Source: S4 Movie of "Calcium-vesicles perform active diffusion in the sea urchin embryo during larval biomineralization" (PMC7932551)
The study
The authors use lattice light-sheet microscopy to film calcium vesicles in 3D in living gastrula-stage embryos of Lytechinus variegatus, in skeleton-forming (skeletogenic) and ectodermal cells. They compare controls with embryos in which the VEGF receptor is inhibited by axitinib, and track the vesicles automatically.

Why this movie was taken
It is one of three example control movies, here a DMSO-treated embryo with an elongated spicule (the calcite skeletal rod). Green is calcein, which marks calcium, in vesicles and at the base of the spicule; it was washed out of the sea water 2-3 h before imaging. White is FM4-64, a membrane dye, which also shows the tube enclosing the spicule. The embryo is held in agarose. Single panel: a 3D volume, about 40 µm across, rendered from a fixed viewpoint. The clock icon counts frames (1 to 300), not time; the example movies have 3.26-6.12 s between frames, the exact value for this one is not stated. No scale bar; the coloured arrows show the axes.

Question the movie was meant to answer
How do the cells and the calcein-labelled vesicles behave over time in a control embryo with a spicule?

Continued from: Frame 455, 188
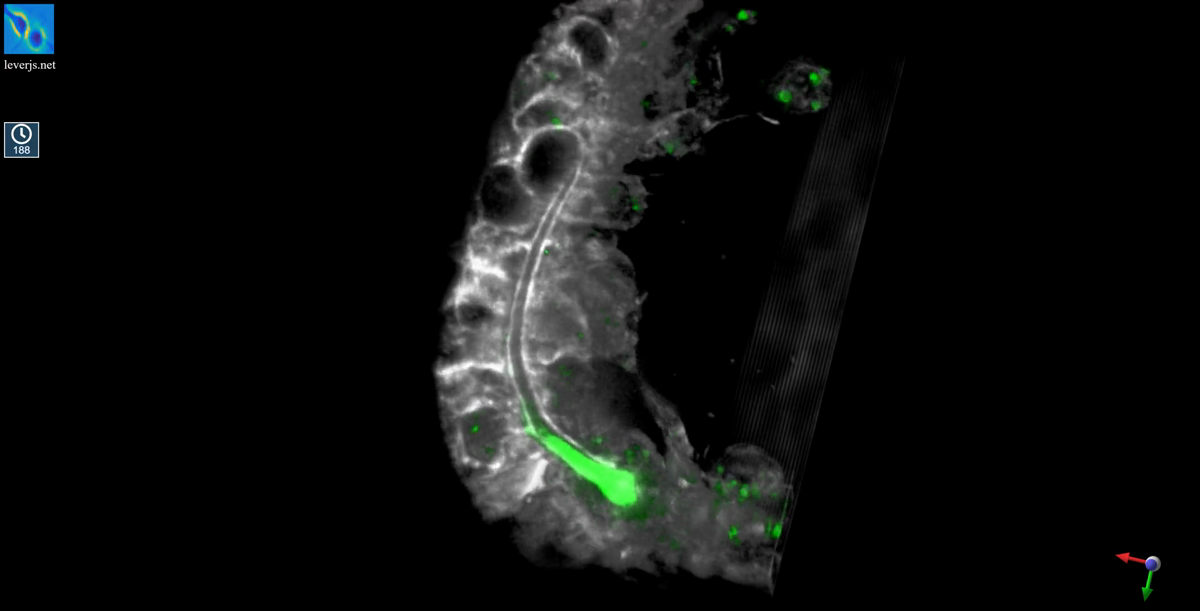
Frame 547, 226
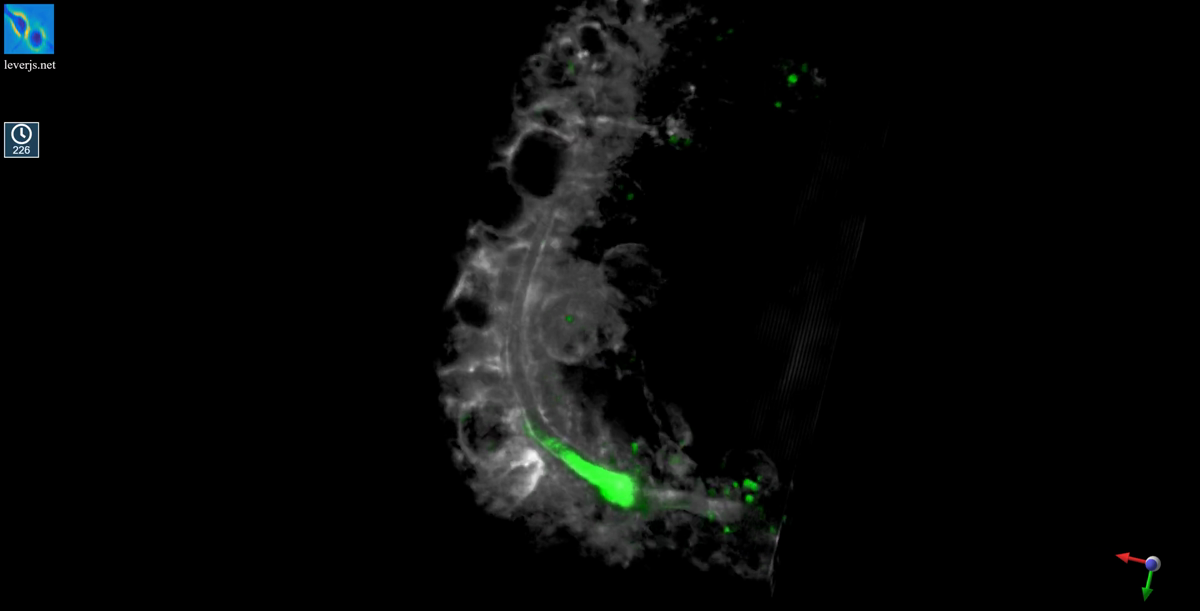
The skeletogenic cells keep rounding, blebbing and probing along a spicule that stays fixed. Over roughly 2-4 minutes, an arc of membrane in the formerly rounded cell's area closes into a nearly complete ring by clock 207-220. It may be a newly rounded cell under its neighbours or a large internal compartment; the calcein spot within its outline makes a nucleus less likely, unless the spot lies at another depth. Above it, a lobe swells into the blastocoel around clock 201-214, probably a pressure-driven bleb.

The basal process thins to beaded strands, shortens into a swollen stub by clock 207, then extends again, so it is exploratory rather than a stable bridge. In the blastocoel, a thin straight process reaches the edge of the isolated vesicle-rich cell at about clock 213-220, probably a filopodium renewing contact.

The small calcein spot beside the upper shaft holds its place against the tube wall until about clock 222, then fades. This could be a docked vesicle, but its entry into the rod is not seen. Other vesicles near the base and mid-shaft do not visibly enter either.

At clock 226, FM4-64 dims widely and even the mineralised base looks patchier, so the ragged tissue is probably not retracting. The straight band past the base stands out again, as at clock 94, probably exposed skeletogenic tube or cable rather than new growth.

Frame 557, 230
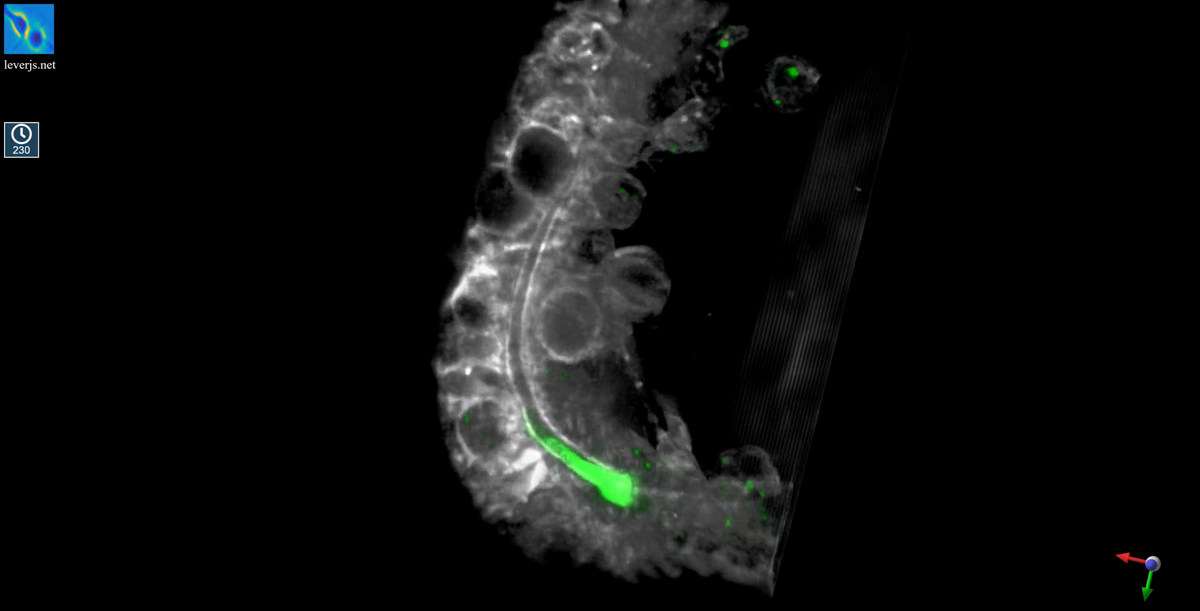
The skeletogenic cells were still intact through the earlier fading. Over about 13-24 s, FM4-64 recovers throughout the tissue, restoring rounded cell bodies along the upper shaft and the membrane around the blastocoelar cell's vesicles. Such a tissue-wide return is probably recovered visibility, not simultaneous regrowth.

The ring beside the mid-shaft becomes complete, with a smooth interior inside a broader cell body. The calcein spot within its outline fades early and is gone, so it may have lain at another depth. A nucleus ringed by internalised membrane is now more plausible than I allowed, though a large vacuole or an underlying cell remains possible. The neighbouring lobe persists with an internal partition, so it may be two overlapping protrusions.

Faint membrane fills the area below the ring, suggesting the lower cell still spans it. The straight band past the base is covered again, supporting exposure over growth. The rod is unchanged, and the dimmer vesicles near its base do not demonstrate deposition.

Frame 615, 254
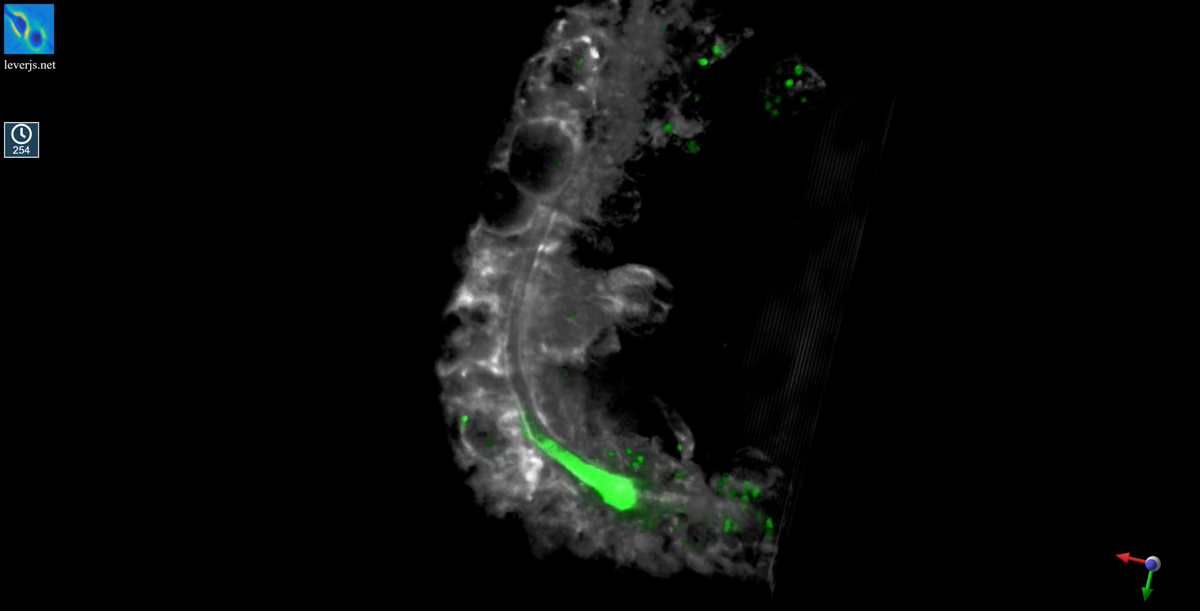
The skeletogenic cells keep remodelling their free surfaces while the spicule stays fixed. Over about 1.5-2.5 minutes, the ring beside the mid-shaft gains an inner membrane arc around clock 242, then turns angular with small bulges by clock 247-250. A calcein spot reappears intermittently within it. This favours a deforming cell surface or overlapping lobe over the nucleus I suggested, though a large vacuole remains possible.

The neighbouring lobe rounds into a smooth, FM4-64-rich knob by clock 242, perhaps a bleb with folded membrane, and then shows a partition again. The strands linking this region to the basal process are lost by the same time, and the process narrows to a stalked finger, consistent with retraction.

A small group of calcein vesicles persists beside the spicule base, more numerous from clock 247 but with none seen entering. The late ragged outlines and extra vesicles elsewhere coincide with FM4-64 dimming, so they are not clear evidence of retraction or calcium uptake. The rod shows no growth.

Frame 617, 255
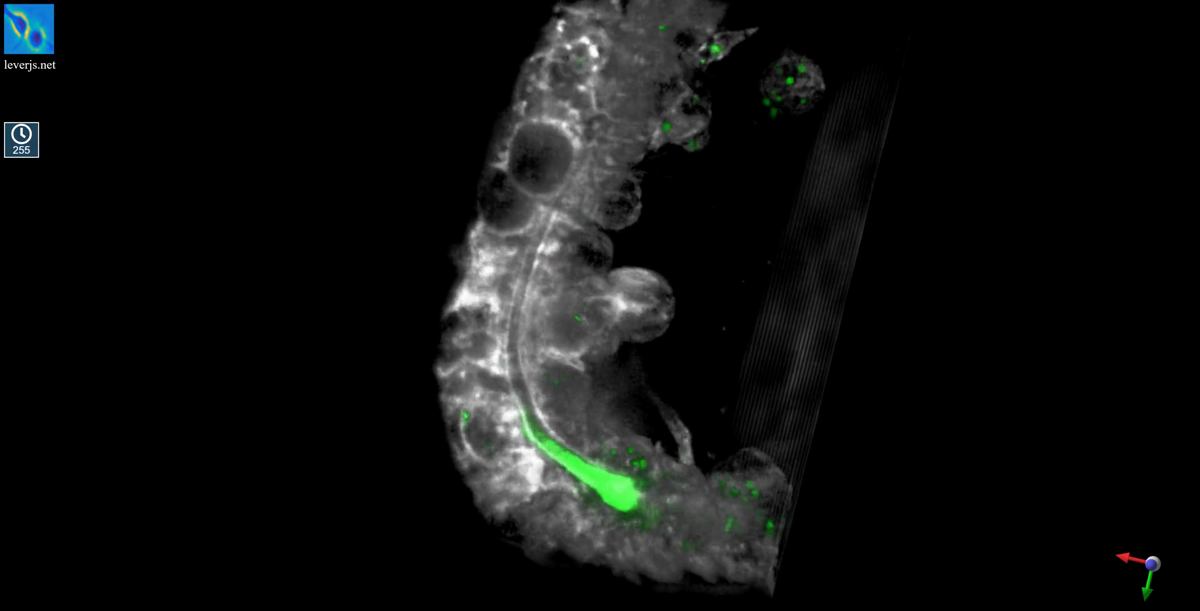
The skeletogenic cells are intact, and the raggedness at clock 254 was mostly lost membrane signal rather than retraction. In one interval (about 3-6 s) FM4-64 recovers in ectodermal, skeletogenic and blastocoelar cells together, too widespread and fast for simultaneous regrowth.

The mid-shaft knob again has a smooth, continuous outline with bright membrane at its neck, as expected of a bleb or a rounded lobe joined to the cell behind it. Beside the upper shaft, rounded cell bodies replace the apparent gap. A bright membrane ledge separates the mid-shaft cell from its lower neighbour, whose faintly filled interior supports a spanning cell rather than an empty hollow. The basal finger is still rooted and similar in length, so it has not fully retracted.

Calcein vesicles keep nearly the same places beside the base, at mid-shaft and in the blastocoelar cell, indicating little net transport over seconds. The rod is unchanged, with no vesicle seen entering.

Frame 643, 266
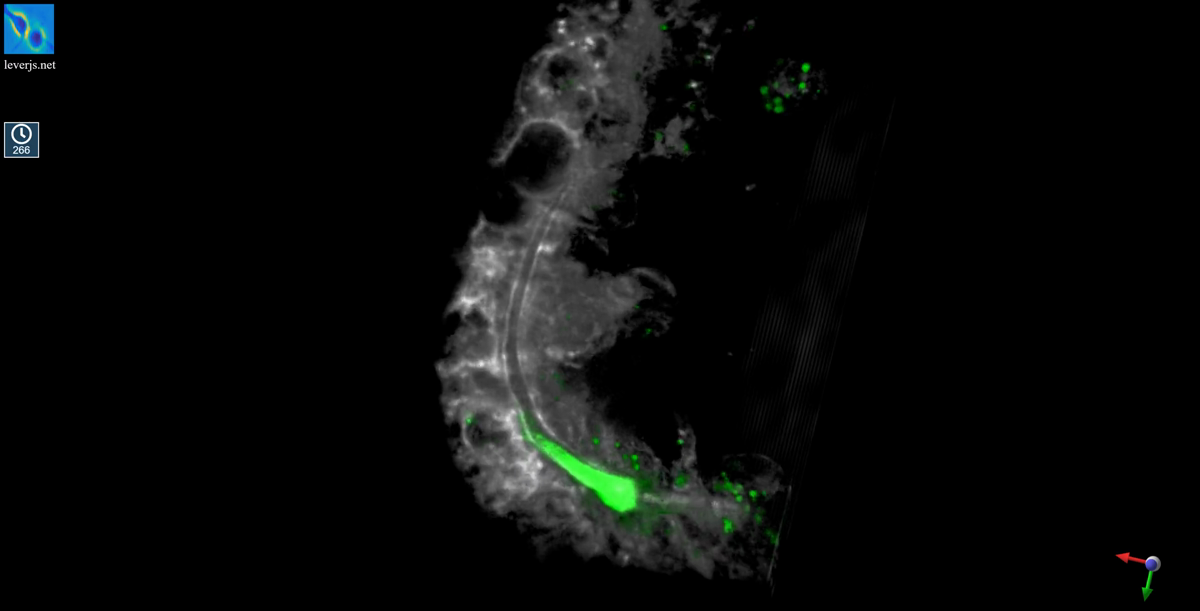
The spicule stays enclosed in its membrane tube, and a brief loss of calcein shows how far that tube extends. Around clock 264 even the mineralised base goes dark, then returns unchanged in place and shape by clock 266, so this was lost signal rather than dissolution. Meanwhile FM4-64 lines run along the normally calcein-filled base and continue past it as a thin band. This strengthens the earlier reading that the band is pre-existing skeletogenic tube or cable, not new growth.

Over about 35-70 s, the mid-shaft knob loses its smooth dome, becomes angular by clock 258, then rounds again with internal membrane folds. It deforms without clear net extension, probably through shifting cortical tension. Its late fragmentation accompanies widespread FM4-64 dimming, so retraction is uncertain.

The basal finger changes shape but stays rooted, with a calcein spot near its tip at the end, possibly a vesicle inside it. Vesicles beside the base persist, and none is seen entering the rod.

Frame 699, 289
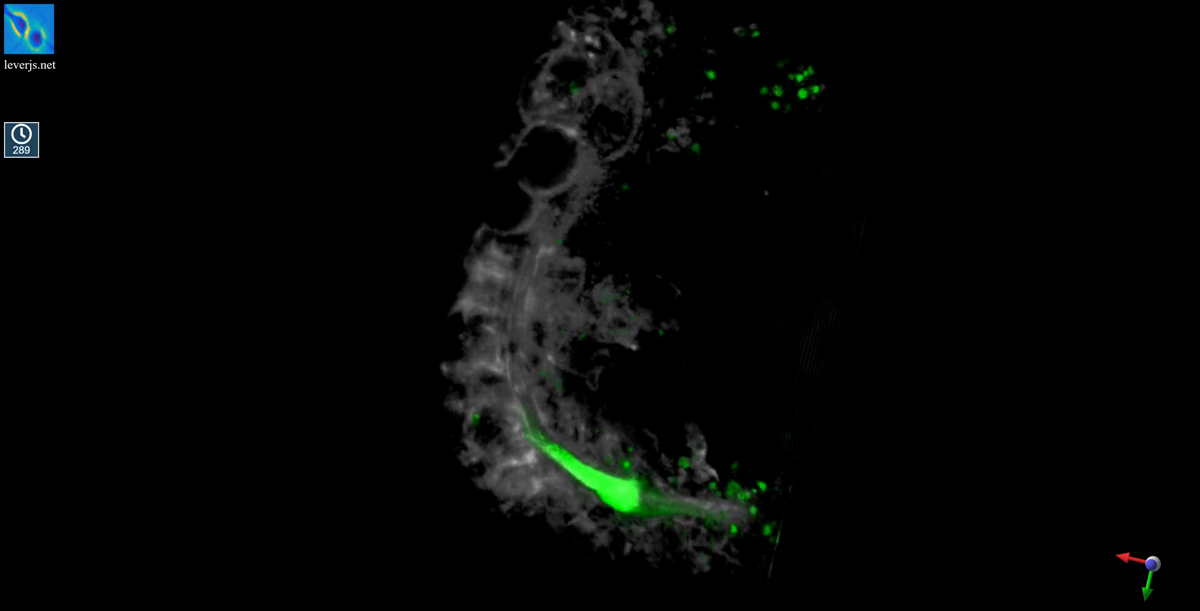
The mid-shaft skeletogenic cell draws its membrane-rich body back to a tapering point inside a lobe whose thin outer dome persists. Over roughly 1-2.5 minutes, the lobe seen around clock 268-273 shows a spike by clock 281, yet a curved membrane stays at the same reach and by clock 287 caps a dark space joined to the cell. This fits a bleb whose contents retreat from its dome, probably under cortical contraction, though the curved membrane could belong to a separate lobe.

The basal finger stands upright, then thickens and leans toward the shaft by clock 281-286, so it is still active, not steadily retracting.

At clock 289 FM4-64 dims widely and calcein stands out, so the fragmented cells and the extra blastocoelar vesicles are probably not real changes. Faint calcein also tints the band past the base, perhaps weakly labelled tube or blur from the base. Compared with the similarly membrane-dim clock 149, calcein spots along the shaft and down to the base have fallen again (about 23 to 10), while those beyond the base (24 to 21) and in the blastocoel (16 to 14) have changed little. Labelled cargo beside the rod is therefore probably dwindling, but none was seen entering the rod, which shows no growth.

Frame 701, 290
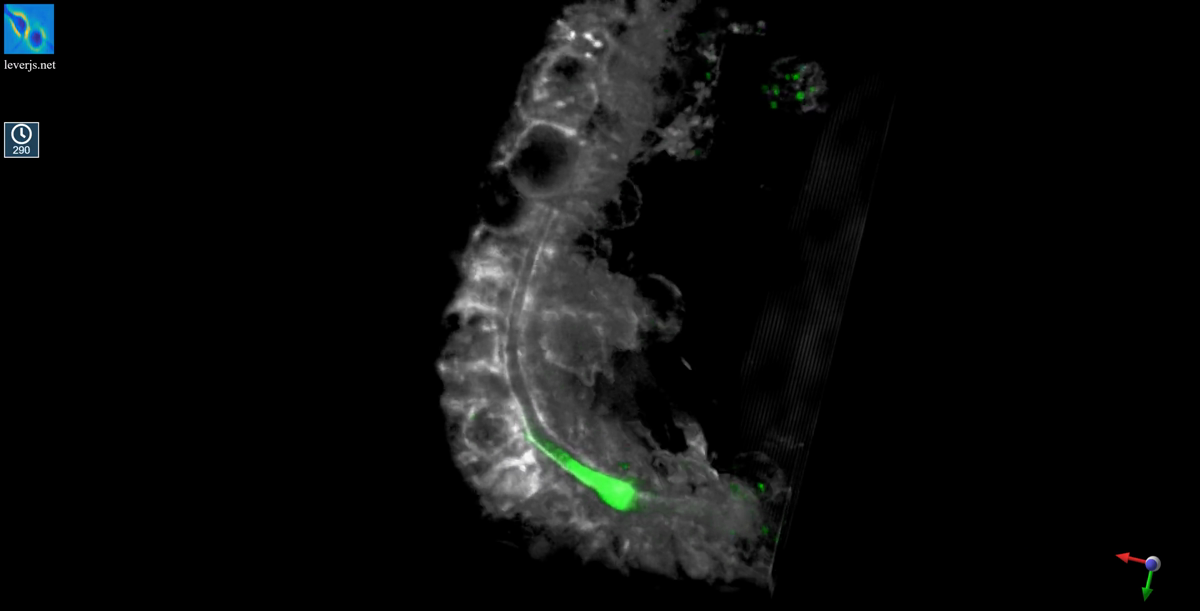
The skeletogenic cells are intact, with continuous cell bodies along the spicule. FM4-64 returns across ectodermal, skeletogenic and blastocoelar cells within one interval (about 3-6 s) while calcein dims everywhere, so the display balance has probably swung back, with no regrowth or calcium release implied.

At mid-shaft, the thin curved membrane still caps a dark space and joins the cell at its lower side, so a thin-walled bleb or separate lobe persists. A similar thin, rounded outline beside the upper shaft may be another bleb. The lower cell fills the space down to the base, and the basal finger stays rooted.

Calcein vesicles in the blastocoelar cell keep their places inside a restored membrane outline, showing little net transport over seconds. The tube's paired membranes run unbroken along the unchanged rod, with no vesicle seen entering.

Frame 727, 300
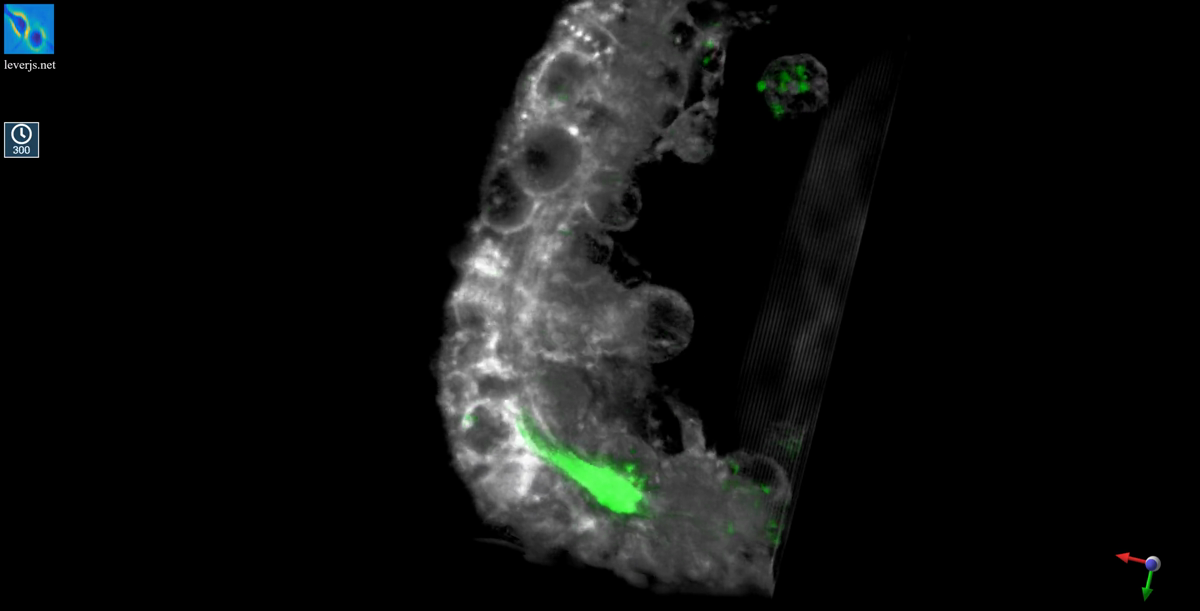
The mid-shaft skeletogenic cell keeps a rounded bleb-like lobe throughout the last 30-60 s. Its full outline returns by clock 291 as FM4-64 brightens, so the arc at clock 290 was part of this existing lobe. Membrane strands cross it by the end, perhaps surface folds or cortex reassembling under a bleb.

A thin strand links the basal finger to the mid-shaft cell at about clock 291-293, then is lost. The finger shortens against the lower cell before a gap reopens beside it, consistent with contact probing. A smooth oval area beside the shaft may be the lower cell's nucleus.

The calcein-marked base looks about twice as broad within one interval at clock 291, far too fast for mineral growth. The tube's paired membranes blur at the same step, so a shift of the sample or loss of sharpness is likely, together with brighter signal. Vesicles persist beside the base, while spots along the mid-shaft cell's lower edge appear briefly and fade. Blastocoelar vesicles rearrange locally. Over the whole movie, this control shows active cell surfaces, mobile calcium stores and fewer labelled vesicles beside the rod, but no resolved vesicle entry or measurable rod growth; slow deposition remains possible.

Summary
In sea urchin embryos, skeletogenic cells fuse into a membrane tube, load calcium into vesicles and build a mineral rod inside the tube. This control was filmed for about 16-30 min at the quoted frame intervals. The calcein-marked base and enclosed shaft showed no measurable growth, while the cells around them changed shape continually. The rod's far end was often indistinct, so slow tip growth could be missed.

A vesicle crowd beside the base at clock 1 moved up the blastocoel-facing side by about clock 20, spread back by clock 74, then regrouped and scattered by clock 93. A round ectodermal cell lost its outline by about clock 44. A mid-shaft cell rounded up by clock 148-150 and relaxed by clock 188 without dividing. A rounded lobe, probably a bleb, swelled from about clock 201 and repeatedly deformed through clock 300. A finger near the base extended, shortened and probed. A long blastocoelar process retracted, mostly at clock 102-110, beside a cell that rounded up.

Abrupt opposite swings in FM4-64 and calcein, such as clock 93-95 and 148-150, were probably display changes rather than calcium uptake or release. Calcein also vanished everywhere, base included, in nine brief episodes, which must be signal loss.

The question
The movie answers it partly. Skeletogenic cells actively round, probably bleb and extend processes around a stable spicule (clock 150, 255, 300). Calcein vesicles persist near the base, in blastocoelar cells and in some ectodermal cells. They hold their places over seconds (clock 149-150, 254-255) but redistribute over minutes, partly with moving cell bodies (clock 1-39). In three views with similarly dim FM4-64 (clock 94, 149, 289), calcein spots along the shaft and down to the base fall from about 45 to 23 to 10, while those beyond the base (20, 24, 21) and in the blastocoel (14, 16, 14) hold steady. Cells flanking the rod therefore probably lose labelled cargo. I saw no sustained stream toward the rod and no resolved vesicle entry.

Absence of visible entry does not rule out deposition, which may be slow or involve unresolved vesicles; movement out of view could also explain the loss. Changing visibility limits counts to matched frames, and speeds or directions need 3D tracking. One control also cannot show what VEGF signalling contributes.

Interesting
1. Unlabelled shaft beside labelled vesicles. The shaft beyond the base carries little calcein, although labelled vesicles remain hours after washout. In other embryos rods elongate by deposition at their tips (PMC10994658), so recent mineral may come mainly from newly loaded vesicles, with older ones stored or recycled, though diluted calcein could look the same. The dwindling of labelled vesicles beside the rod leaves slow use possible. The pattern is clear; the interpretation is tentative. Sequential pulses of two calcium-binding dyes, filmed with the vesicles, could test it.

2. Repeated rounding and lobing without division. The mid-shaft cell rounds (clock 150) and a lobe persists later (clock 255-300). Cortical tension may move cytoplasm and vesicles. I am confident of the shape changes, less so of blebbing or whether one cell makes both. Label actin, myosin and nuclei, then inhibit myosin or ROCK.

3. A vesicle-rich blastocoelar cell with passing contacts. It keeps its cargo from about clock 150 to 300 and mostly looks isolated, but a thin process from neighbouring cells reaches its edge at about clock 213-220. It could be a migrating skeletogenic cell or another mesodermal cell storing calcium. Whether the contact is functional is unknown. A skeletogenic lineage marker and photoactivated cytoplasmic dye would test both.

